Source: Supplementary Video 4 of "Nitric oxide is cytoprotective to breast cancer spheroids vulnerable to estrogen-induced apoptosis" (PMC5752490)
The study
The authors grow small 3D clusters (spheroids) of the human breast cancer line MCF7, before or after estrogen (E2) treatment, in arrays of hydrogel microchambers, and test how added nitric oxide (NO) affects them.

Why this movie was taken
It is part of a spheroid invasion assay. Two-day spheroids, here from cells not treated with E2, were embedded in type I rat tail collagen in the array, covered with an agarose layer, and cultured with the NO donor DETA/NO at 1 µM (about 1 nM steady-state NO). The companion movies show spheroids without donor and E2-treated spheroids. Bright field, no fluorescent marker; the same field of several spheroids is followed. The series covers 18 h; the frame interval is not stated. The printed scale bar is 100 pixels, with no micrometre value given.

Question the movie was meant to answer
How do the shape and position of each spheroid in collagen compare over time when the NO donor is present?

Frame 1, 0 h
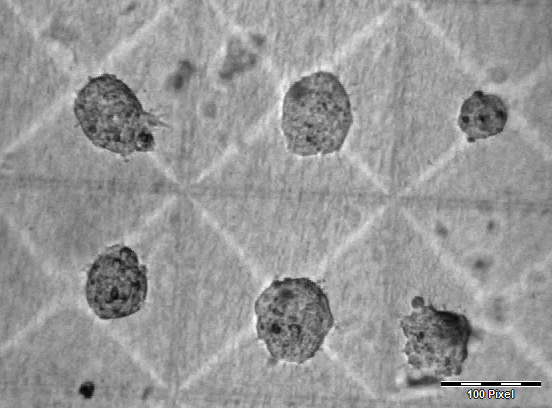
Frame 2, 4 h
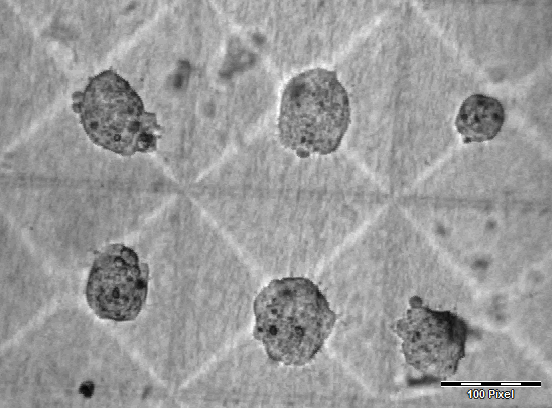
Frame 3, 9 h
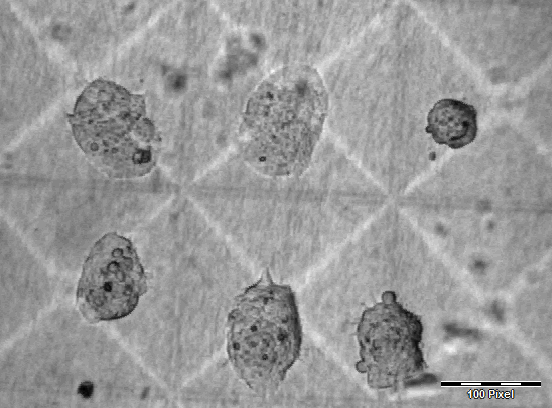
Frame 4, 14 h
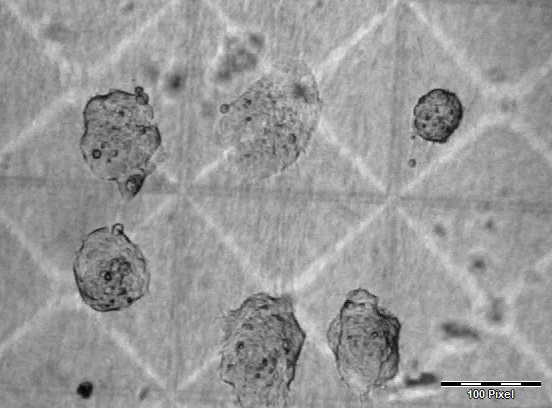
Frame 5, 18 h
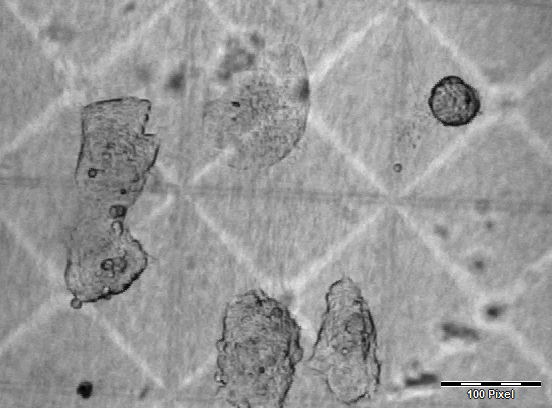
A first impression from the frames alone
The smallest spheroid reverses course, becomes a smooth ball and leaves a trail of fine particles on the side it retreats from. Seen: it moves inward until 14 h, then outward and slightly upward by 18 h, with a darker, smoother outline. A patch of fine granules lies along its former inward margin, while a separate particle keeps moving inward, so the distance between them grows. Inference: an adhesive contact may have ruptured, letting cortical tension recoil and round the cluster and leaving membrane remnants such as retraction-fibre residue. Shed apoptotic fragments are another option. The opposite motion of particle and spheroid argues against simple carriage of both by one moving gel.

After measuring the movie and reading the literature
Small tumour cluster backs up, leaving granules behind
In one movie, one of six clusters of breast cancer cells crept about 45 pixels one way over 14 hours, then moved back about 22 pixels by 18 hours, ending rounder and with a small patch of fine granules around its former front edge, while a cell-sized particle kept going in the original direction; the cause is untested.

What would decide the cause is missing: no membrane or death dye, no collagen beads, no adhesion or myosin block, and 4-5 h between images. What follows is one event in one of six clusters.

The smallest MCF7 cluster in the nitric oxide donor movie does turn back. With at most 2 px of stage drift removed, its centre moves inward by 28.7 and 15.2 px in the two intervals ending at 9 and 14 h, then 21.7 px outward and up by 18 h. The upward part is nearly as large as the outward part and began earlier. A cell-sized particle keeps moving inward; its separation from the cluster grows from 39 to 86 px. Frame 6 repeats frame 5, so the movie offers one image of the end state, but Fig. 9A shows the ball at the same place in a visibly different 18 h picture.

The outline smooths: circularity 0.925 to 0.975. The axis ratio merely returns to its early value, area falls only 3%, and the dark rim depends on focus.

Granules stand out at 18 h: 4.1 per 1000 px against at most 0.85 in control patches of that image, and 0-1.1 earlier in the same place. They are tiny, seen in one image and unresolved in the figure. Three of nine lie inside the 14 h footprint, two at its edge, four 7-17 px ahead. Either an unseen front extended after 14 h and withdrew, or debris fell ahead. A faint texture between cluster and particle and the thin sheets of neighbours favour the first, but no sheet is seen on this cluster.

My reading is loss or withdrawal of the inward attachment, then rounding with residue (about 45%). Rounding with retraction fibres after partial adhesion loss is known in single cells, and MCF7 spheroids adhere to collagen. Rupture and recoil remain inference. Shed debris is close behind (about 33%): granular halos surround clusters in the formation movie that matches the E2-treated cells. The particle's opposite motion argues against bulk gel flow, as the first reader said, but local collagen motion is unmeasured.

None of 18 clusters in the three collagen companions shows the sequence. The one that looked more compact did not gain circularity and had no granules. No link to nitric oxide can be made.

The paper shows endpoints and measures net displacement: here 30 px of a 69 px path. That caveat is the useful outcome. The event is a single, unlabelled case of a familiar kind.

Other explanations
1) Shed apoptotic or secreted debris beside a cluster that wandered actively (about 33%). For: granular halos gather around clusters in s007, which matches the E2-treated layout of Fig. 2; a cell-sized body had separated from this cluster by 9 h; four granules lie beyond the 14 h footprint. Against: the patch is one-sided and stands out only at 18 h. Untested: no death marker.
2) Slow active change of direction with ordinary retraction residue, no adhesive failure (about 16%). Not separable from the best reading at this frame rate.
3) Gel movement or tearing carries the cluster (about 5%). Against: grid and fixed debris stay within 2 px and the particle moves the other way. Local collagen motion is untested (no beads).
4) Focus or codec artefact (about 1% for the motion). It does contribute to the darker outline: Fig. 9A at 18 h shows a much thicker ring than the movie frame downsampled to figure size, and background sharpness falls through the series. Defocus does not give a 22 px displacement.

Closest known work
Nearest opened: PMC10165398 (by keyword): partial loss of adhesion makes interphase cells round up through actomyosin and leave retraction fibres. Same: rounding with residue. Differs: single cells detached by enzyme or in mitosis. Left as new: only that one multicellular cluster in collagen looks alike, without a test of mechanism.
PMC10875056 (opened by keyword): MCF7 spheroids adhere to collagen, not agarose; cells detach and spread at low collagen density. No reversal or residue in the passages read.
PMC9786993 (abstract only): migrasomes and retraction fibres behind single migrating cells.
PMC4791242 (abstract only): spheroids contract collagen before invading; no retreat in the abstract.
PMC5752490 (source, opened): same field, endpoints only.

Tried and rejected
First segmentation included halo; replaced by a darkness threshold. A check segmentation of the donor-free companion cluster filled the frame; discarded. A check: segmentation of the E2 + donor cluster fails (area jumps), so its granule counts (15, 1, 2, 2) are not used; the broad null is not used because its mask covered most of the patch, leaving 2 spots. Stage drift rejected. Downsampling as the cause of the figure's thick ring rejected. Searches for running spheroids, active dewetting and trail-leaving clusters found nothing close.

